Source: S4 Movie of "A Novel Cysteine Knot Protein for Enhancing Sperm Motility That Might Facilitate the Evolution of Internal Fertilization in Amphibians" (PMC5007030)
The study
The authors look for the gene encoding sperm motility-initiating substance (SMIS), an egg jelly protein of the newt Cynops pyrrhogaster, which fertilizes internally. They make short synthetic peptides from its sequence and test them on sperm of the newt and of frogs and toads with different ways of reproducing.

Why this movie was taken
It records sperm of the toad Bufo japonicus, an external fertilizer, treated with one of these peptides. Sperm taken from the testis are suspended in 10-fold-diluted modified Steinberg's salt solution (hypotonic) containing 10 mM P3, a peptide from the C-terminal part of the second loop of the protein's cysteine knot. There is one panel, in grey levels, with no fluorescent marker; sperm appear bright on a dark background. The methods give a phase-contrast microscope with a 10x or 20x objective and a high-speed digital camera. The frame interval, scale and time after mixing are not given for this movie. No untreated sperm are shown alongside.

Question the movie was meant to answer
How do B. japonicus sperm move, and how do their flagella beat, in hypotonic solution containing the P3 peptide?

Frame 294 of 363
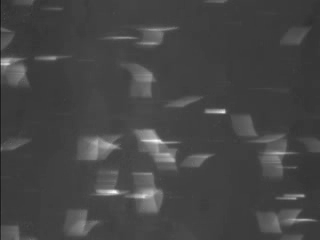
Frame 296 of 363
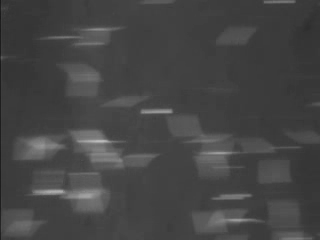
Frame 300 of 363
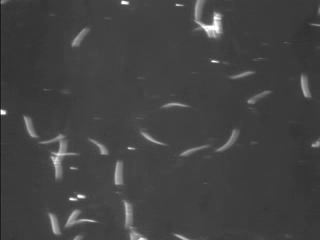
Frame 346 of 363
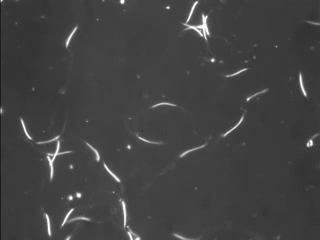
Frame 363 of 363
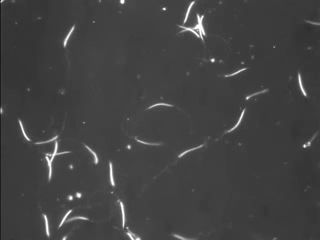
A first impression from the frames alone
Long flagella held in a nearly still arc while the head still trembles: possibly a stiff tail with only the undulating membrane working. Seen: the two tails keep an almost unchanged circular outline for about 60 frames. The upper head trembles about every six frames, roughly half the rate of most neighbours. Faint, lasting arcs are also visible in the other two fields, so this may be a recurrent state. Known: toad sperm tails have an axial rod and an axoneme at the edge of an undulating membrane. Inference: the axoneme may ripple the membrane along a rod fixed in one curve, giving small head recoil and no thrust. That would be a different motility mode from cells whose whole tail bends. A calcium-type asymmetric arrest, or mutual hindrance of two cells, are alternatives.

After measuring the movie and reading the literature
Slowly changing arced toad sperm tails can ripple
In a film of toad sperm, two of five tails measured, one curved and one straight, carry small ripples running from head to tip, while the two ring-forming tails first noted do not show such ripples clearly and one of them is too faint in the compressed film to judge beyond its base.

What counts against a general claim comes first. Waves running from head to tip were clear in 2 of the 5 tails I tested, and in neither of the two ring-forming sperm that drew the first reader's attention. Rod and membrane cannot be told apart in this film, and no untreated toad sperm are shown, so the mechanism and any role of the peptide are untested.

The ring is real. The upper head trembles every 5.8 frames, while neighbours with a clear beat take 2.6 to 3.6. The upper sperm drifts like floating debris, so no thrust is detectable. But the ring is not frozen: the lower sperm turns 18 degrees and the upper arc slowly opens. The lower head does not share the tremble, and no wave was found on its smeared tail.

The upper tail moves with the head near its base, though the direction of travel is weak. Farther out no beat is seen, but the tail is only 2 to 3 grey levels above background and, at two points, over 80% of pixel values are copied unchanged between frames, as in blank areas. Artificial beating tails that faint disappeared when I recompressed the film; brighter ones survived. My compression was harsher than the original, so this shows what can happen, not how much did.

The field-1 arced tail and one straight tail, cell 10, do carry waves of 11 to 13 px at 3.6 to 4.0 px per frame, and this held when every period was searched. In three blank paths the brightness test found nothing; the sideways-position test gave one false hit, so I rely on brightness. In a later window of the same arc the brightness wave remained but the sideways one was not significant. Cell 10's line held within 0.6 px. The arc's line shifted 2 to 3 px in the first window and under 1 px in the second. A third field-3 tail, cell 0, moved sideways with no direction.

The likeliest account is ordinary beating on tails whose mean shape changes slowly, with faint motion partly lost in compression. The paper's stills show one arced tail with two strands and one fine wavy strand, which fits but does not test it. The paper calls the motion vibratory and plots only amplitude classes. In Bufo bufo, sperm with undulating tail membranes are already scored as motile. What remains new is a small measurement on two tails.

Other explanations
1. Distinct mode in arced cells (stiff rod, only the membrane working). For: one arced tail has ripples. Against: one straight tail has the same wave; neither ring sperm shows it; arcs change shape. Rod and membrane not resolved, so not excluded. About 0.12.
2. Compression artefact is the main story (tails beat more widely than shown). For: faint motion erased in simulation, high repeat fraction. Against: the arc is in separately coded key frames and moves with its cell. It could account for the upper tail's outer stillness, not the arc; my simulation was harsher than the original. About 0.18.
3. Calcium-type asymmetric arrest. For: the upper cell is slow and curved. Against: its base still beats. Calcium untested. About 0.05.
4. Mutual hindrance or tails stuck to glass. For: the lower ring sperm is anchored and turns; the field-1 tail seems to end at a fixed spot. Against: the upper ring sperm drifts freely; the field-1 arc has no ring partner. May contribute; about 0.10 as main cause.

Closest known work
Nearest: PMC3513296 (opened, passages), common toad Bufo bufo: sperm with undulating tail membranes are scored motile. Same: undulating tails are the working sign of toad sperm motility. Differs: in the passages read, no waveform or curvature. Left as new: only wavelength and speed in pixels and frames for two B. japonicus tails, and that one was arced and one straight.
PMC5007030 (source, opened): newt sperm with stiff axial rod, undulating membrane and circular tracks; Bufo only called vibratory.
PMC8075587 (opened, passages): Euglena flagellum shape set by axoneme against paraflagellar rod; a physical analogue.
PMC10063217, PMC5680276, PMC8249298 (search abstracts only): sperm waveform, mean curvature, circular swimming; background.

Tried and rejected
Kymograph of the upper tail fixed in space and pixel power along a fixed arc: misleading because the sperm drifts; the fixed-arc power did not exceed null periods. Half-period waves on the upper tail: not found (p=0.36, 0.98). First path for cell 0 was off the tail; retraced in a check. Its brightness gave p=0.013 at 7.5 frames with no direction, treated as slow change. Lateral position alone rejected as proof because 1 of 3 blank paths gave p=0.003. Field-1 head tremble at the tail period: not found. Real rates cannot be given: frame interval unknown, aliasing possible. The codec simulation recompresses compressed frames (repeat fraction 0.82-0.90 against about 0.70-0.76 in most original frames). The five tails were chosen for visibility, not at random. My first version said 'as straight neighbouring tails do'; that rested on one straight tail and is withdrawn.

